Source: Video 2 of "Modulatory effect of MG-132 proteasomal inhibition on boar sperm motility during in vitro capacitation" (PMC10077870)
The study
The authors incubate washed, freshly ejaculated Duroc boar sperm in capacitating medium for up to 3 h with or without MG-132, an inhibitor of the proteasome's 20S core. They measure motility by computer-assisted sperm analysis (CASA), as well as viability, protein tyrosine phosphorylation and ubiquitination.

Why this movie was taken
It is the washout part of a reversibility test. Sperm spent 2 h in capacitating medium with 100 µM MG-132, were washed, and then equilibrated for 15 min in capacitating medium without inhibitor. A 5 µl sample was filmed in a Leja counting chamber preheated to 38°C, with a negative phase contrast objective and a 50 frames-per-second camera. It is a single grey-scale field with no fluorescent marker; sperm look bright on a dark background. Playback speed and scale are not stated, and about half of the file's frames are duplicates.

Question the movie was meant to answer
After the inhibitor is washed out, do the sperm move, how many of them, and in what way?

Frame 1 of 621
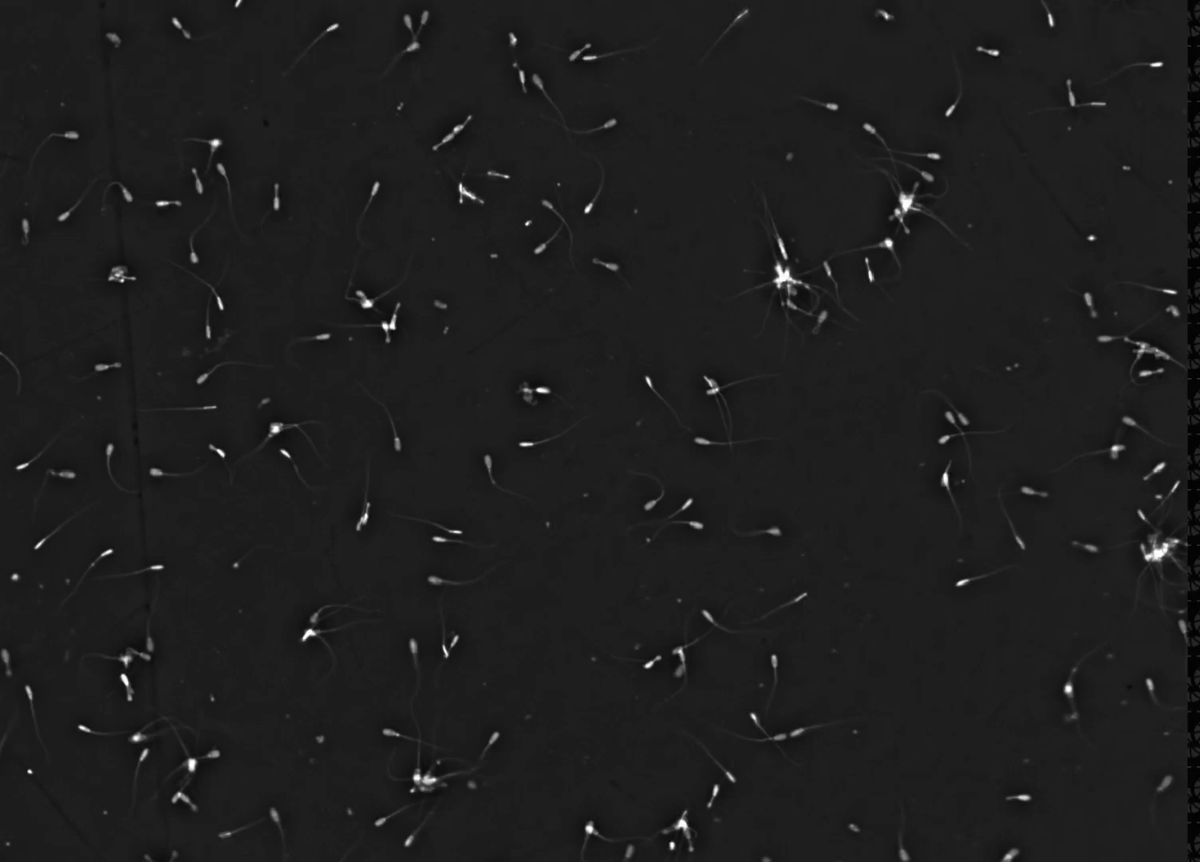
Boar sperm are caught here 15 minutes after MG-132 was washed out, and a single frame cannot yet show which of them are swimming. Each cell has a flat, paddle-shaped head carrying DNA and acrosome, a mitochondria-rich midpiece, and a long flagellum whose dynein motors burn ATP to slide microtubules and bend the tail. In capacitating medium, bicarbonate and calcium normally raise cAMP and PKA activity, which sustains the beat and, with membrane remodelling, prepares sperm to fertilise.

MG-132 is a reversible peptide aldehyde that blocks proteolysis in the proteasome's 20S core. Mature sperm make very little new protein; in boar sperm only the mitochondria are known to translate a few respiratory-chain subunits (PMC6422996). Quick recovery after washout would therefore point mainly to reactivation of existing machinery, whereas persistent immobility would suggest lasting damage or incomplete washout.

Most cells lie singly, and many flagella are sharply resolved as straight or gently curved lines, which suggests slow or resting tails, although a short exposure could freeze a beat. Heads appear broad or as narrow, brighter rods, probably flat and edge-on views. Some sperm are bound head-to-head in clusters with tails radiating outward, an agglutination that boar sperm form during capacitation (PMC11911929); such cells could beat without progressing. Intact outlines do not establish viability.

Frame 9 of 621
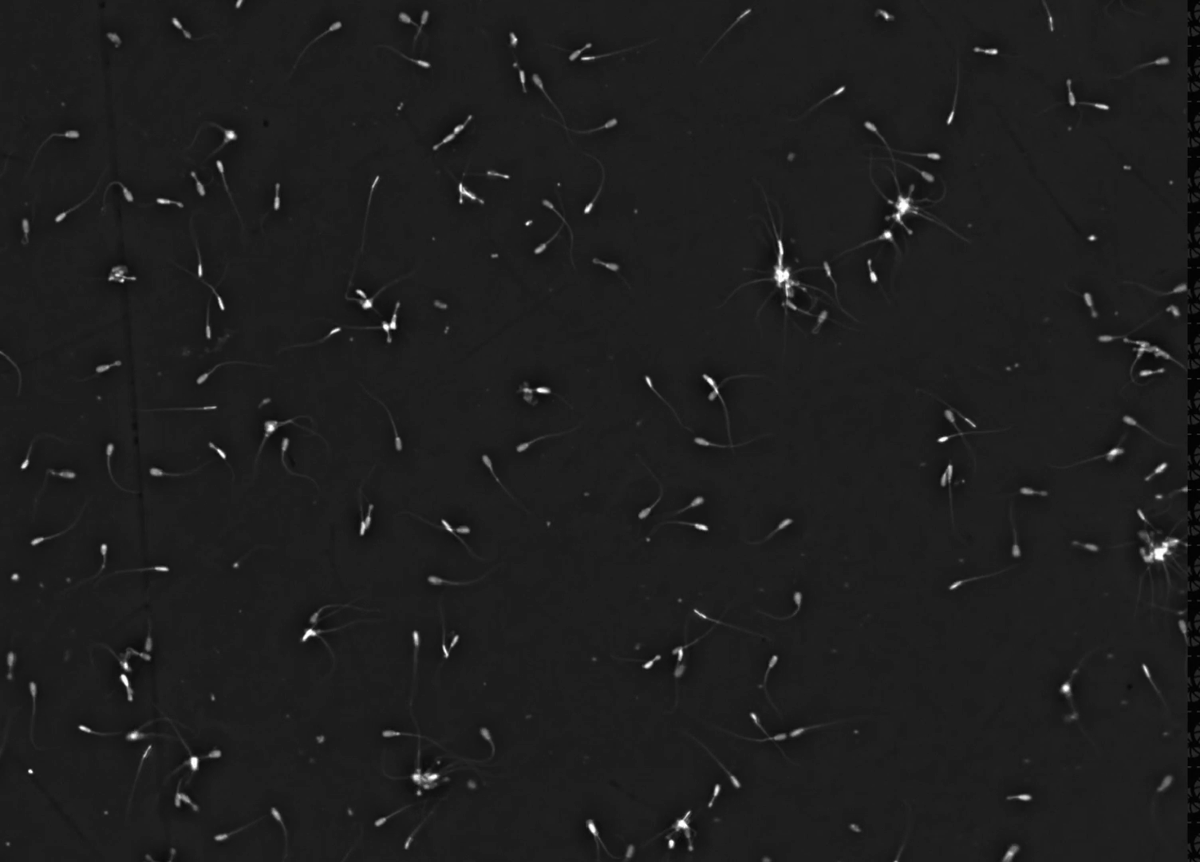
Many sperm are already beating and rolling after the washout, so their dynein motors and ATP supply are working in at least part of the population. Individual heads turn from broad to narrow and bright, or back again, as the flat paddle rotates about its long axis. This supports the edge-on reading and suggests a three-dimensional beat. Free tails also change curvature between frames, and some heads swing or advance by roughly a head length. The sharp tails I took as slow or resting were, in many cells, a beat frozen by a short exposure.

Other single sperm keep the same position and posture, so activity is mixed; they may be dead, quiescent or stuck to the glass. The head-to-head clusters stay put while some of their tails shift, so bound cells can spend energy without travelling. The interval is too short to separate progressive swimming from beating on the spot, and without the inhibited sample it cannot show recovery.

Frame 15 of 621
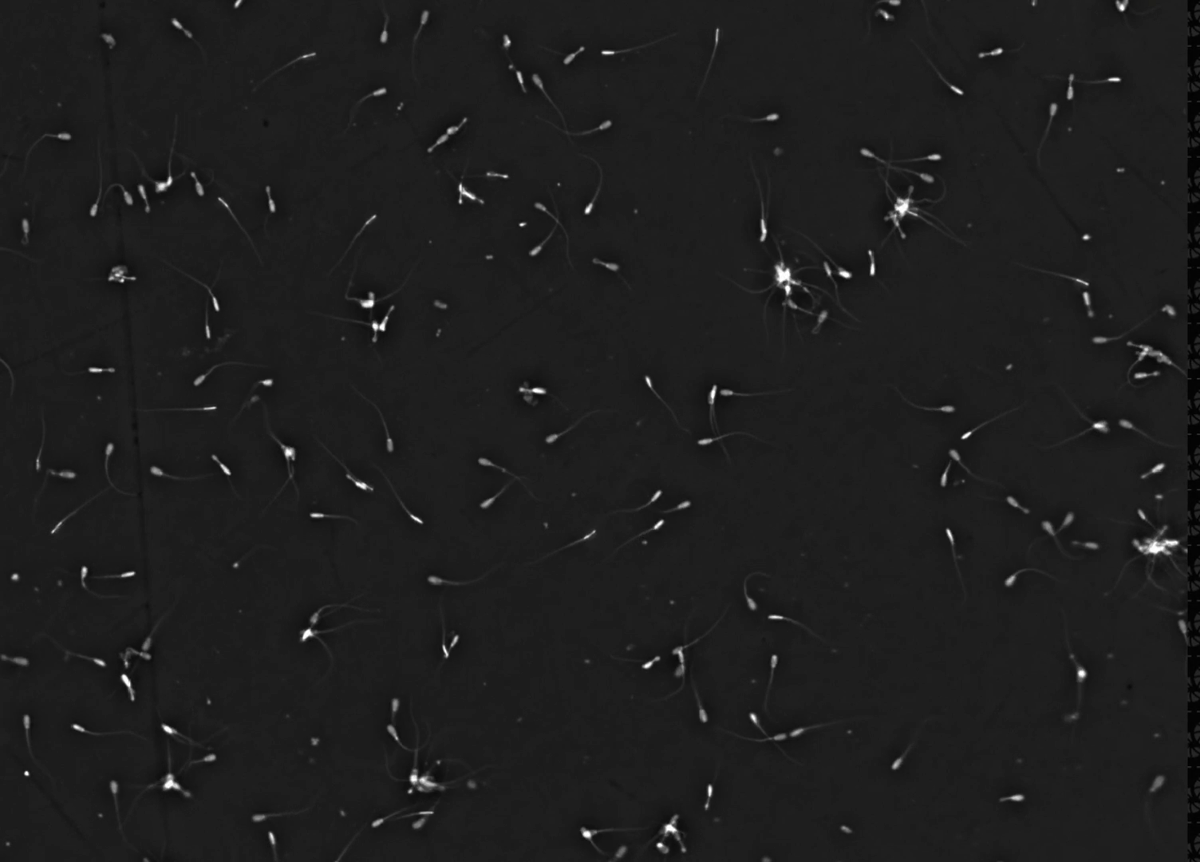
Part of the population is translocating, not just beating on the spot, and the sudden rearrangement in this interval reveals it. The file restarts here: it replays one short recording, so the frame before the jump shows where the sperm finish and the frames after it show where they start. Many free sperm occupy different places at the two ends, while neighbours and the largest head-to-head clusters hold theirs. Bulk flow would have carried the loose cells together, so flagellar thrust is the better explanation. After the restart, several sperm advance head-first by less than a head length, with gently curved tails and rolling heads. That fits forward swimming more than the deep, whip-like bends of hyperactivation, though the stretch is short.

The immobile fraction looks clearer: some single cells are in the same place at both ends, with straight or fixed curved tails, consistent with dead, quiescent or glass-bound sperm. A small cluster lies at a different place and angle at the two ends, probably because a few bound heads cannot fully cancel their tails' thrust, whereas the larger rosettes pull in many directions and stay put.

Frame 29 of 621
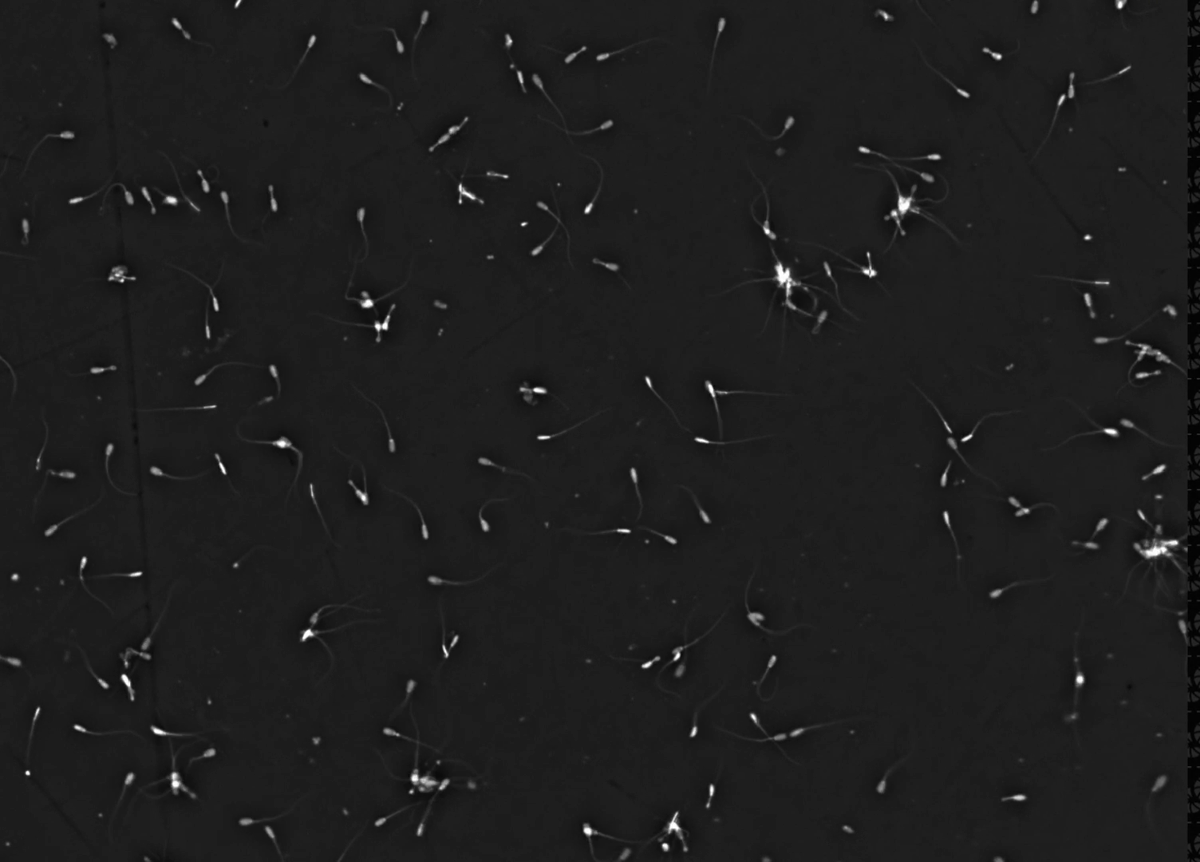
Free sperm now advance head-first step by step, which makes progressive swimming clearer. Several cover about one to two head lengths, and their headings diverge, so flagellar thrust still explains this better than flow. Some turn as they go: one swings from sideways to obliquely downward as its tail changes curve. Asymmetric bending, or the known tendency of sperm to circle near glass, could cause this. Bends stay mostly moderate, with no clear hyperactivated whipping.

Swimmers also run into other cells. Between the two large rosettes, a bright head trailing two tails, probably two sperm joined at the head and swimming together, reaches a stationary sperm, and the heads now touch or overlap. Such a pair can travel because both tails push the same way. The meeting is how a larger cluster could start, but adhesion would need the cells to stay together. A small bound group elsewhere swings its tails around without leaving, so its flagella appear active but tethered.

Many single cells keep the same position and fixed tail shape, so the mixture of swimmers and immobile sperm persists after washout.

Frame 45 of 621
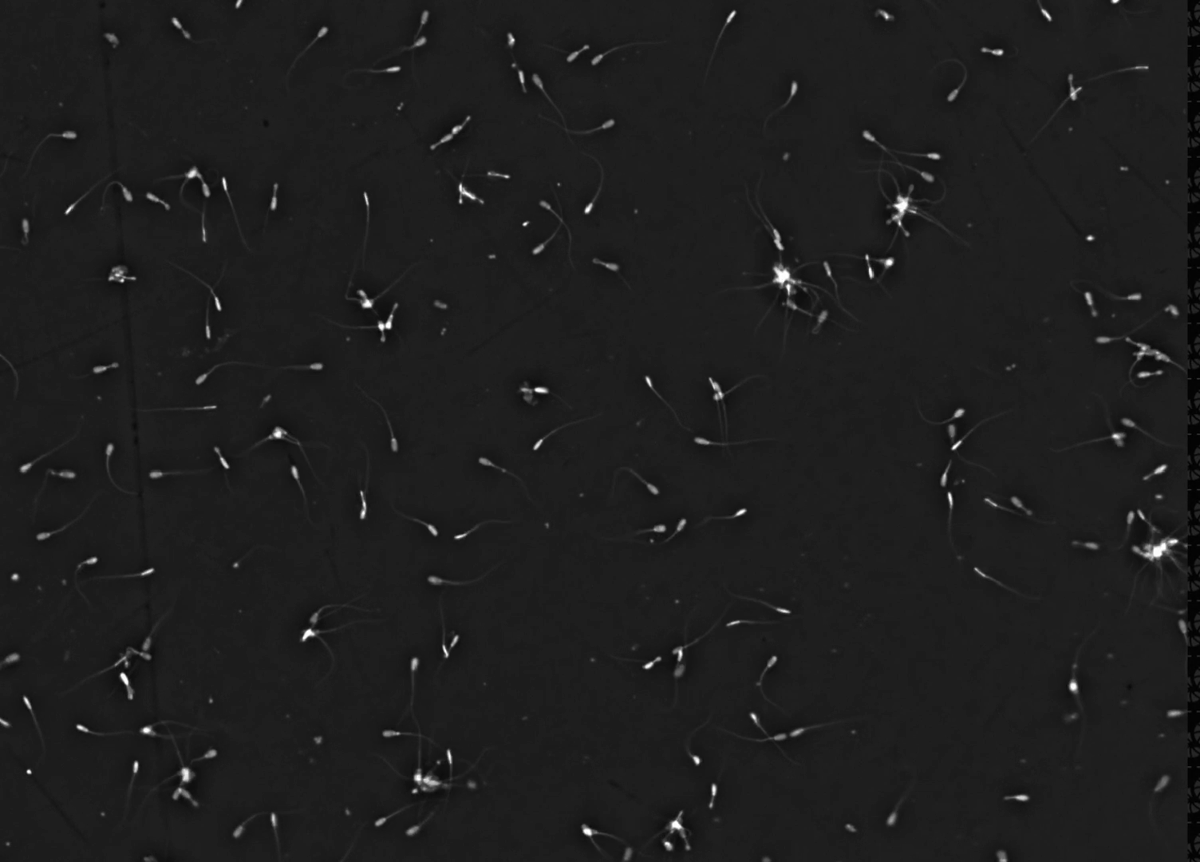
The swimming sperm keep travelling, and the cells now separate by what their thrust achieves. Free ones progress: one beside a motionless neighbour turns from upward to sideways and covers about three head lengths, rolling as it goes, which a sustained beat would produce.

Others beat without travelling. One keeps its head nearly fixed while its tail swings and briefly curls into a hook, probably because the head is stuck to glass. That resembles hyperactivation, but tethering can also exaggerate a bend. Two sperm joined at the head sweep their tails from outstretched to a V yet shift only about a head length, fitting opposed thrusts.

The two-tailed swimmer between the rosettes has slid past the stationary sperm it met, so that contact now looks like a crossing, and a joined pair can evidently pass a neighbour without binding it. Elsewhere a swimmer has driven its head into a small stationary group and is still there, possibly the start of agglutination. The large rosettes and many rigid single cells remain in place.

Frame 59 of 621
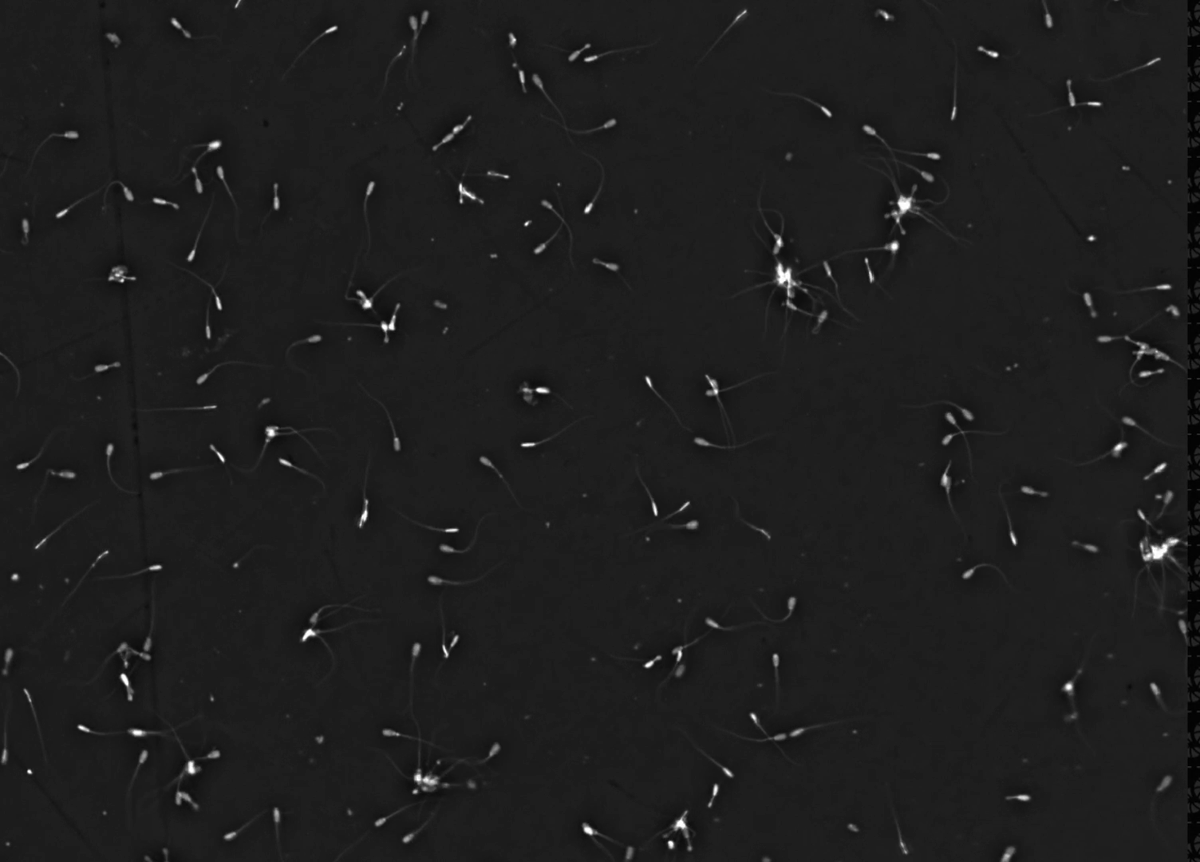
The free sperm keep swimming, and this interval shows how they steer. Near the centre of a loose group of motionless cells, one swimmer bends its tail strongly, swings its head around and leaves in a new direction, roughly a quarter turn or more from its original heading, with the tail straightening behind it. The slow neighbour it passes also shifts and rotates slightly, probably pushed by contact or by the fluid the tail moves. Unequal bending to the two sides would produce such a turn. Calcium is known to increase this asymmetry in sperm, but contact with a neighbour or the glass could do so too, and one turn is not hyperactivation.

Another sperm unfolds a hooked tail into a nearly straight one while advancing about a head length, as expected from a travelling beat. Some overlapping sperm separate again, so many contacts are crossings rather than adhesion. Several others still beat with almost fixed heads, and the large rosettes and rigid cells stay put.

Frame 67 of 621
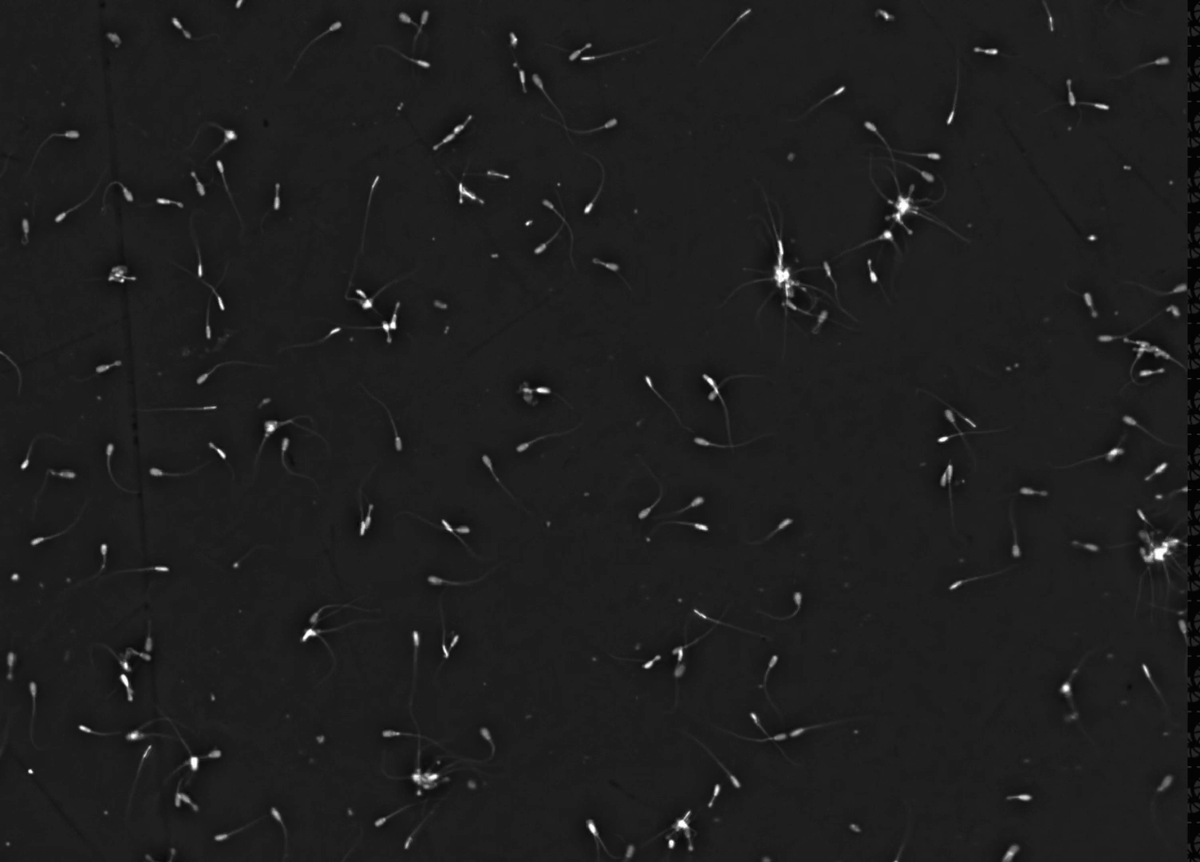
The flagella now show that the same beat can spend its force on forward travel, turning or sideways swing. One free sperm near the motionless cells between the right-hand clusters switches its tail repeatedly between a deep C-shaped bend and nearly straight, while its head turns and advances less than a head length. Strong bends with little progress resemble hyperactivation, but weak adhesion to the glass could look the same, and these frames are too sparse to follow a whole beat.

Other swimmers convert bends into turns: two curve from obliquely downward to obliquely upward while moving about a head length. A nearby sperm instead straightens its curved tail and moves ahead.

Contact still does not guarantee binding: one rolling head swings beside a stationary sperm, then moves away. Another sperm swims toward a small cluster but has not joined it. At the left large rosette, by contrast, two sperm lying together with their tails streaming behind roll, swing those tails and close the last gap until they touch its edge. Rosettes could grow by such arrivals, but touching is not yet adhesion. Many rigid single cells stay put.

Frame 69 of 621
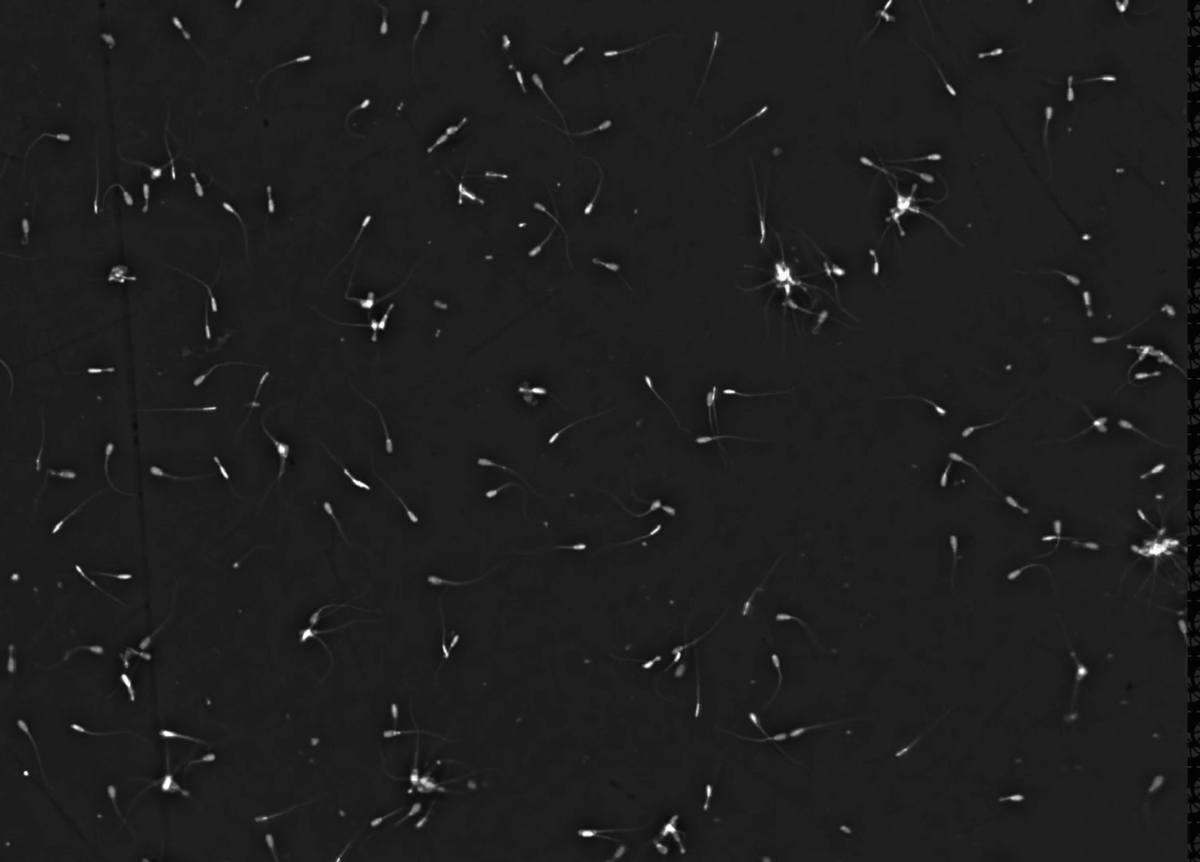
The sperm do nothing new at this step: the file jumps back to the start of the same short recording. The previous frame and this one therefore show the end and the beginning of one swim, about 1.2 s long if its 60 camera frames were taken at 50 per second. Comparing the two still sorts the cells. Many free sperm finish away from where they began, headed in diverging directions, so part of the population is motile.

The non-swimmers fall into two kinds. Some, including several with fixed curved tails, hold exactly the same place and are probably stuck to the glass. Others, along with loose debris, end about half a head length further on in the same direction, as dead or quiescent cells carried by slight fluid drift would.

Small head-bound groups move about one to two head lengths in differing directions, and one also turns; unbalanced tail thrust explains this better than drift. The two large central rosettes keep their cores. Arrivals seen at their edges just before the jump have only been reset, so the jump cannot tell whether they would have stayed.

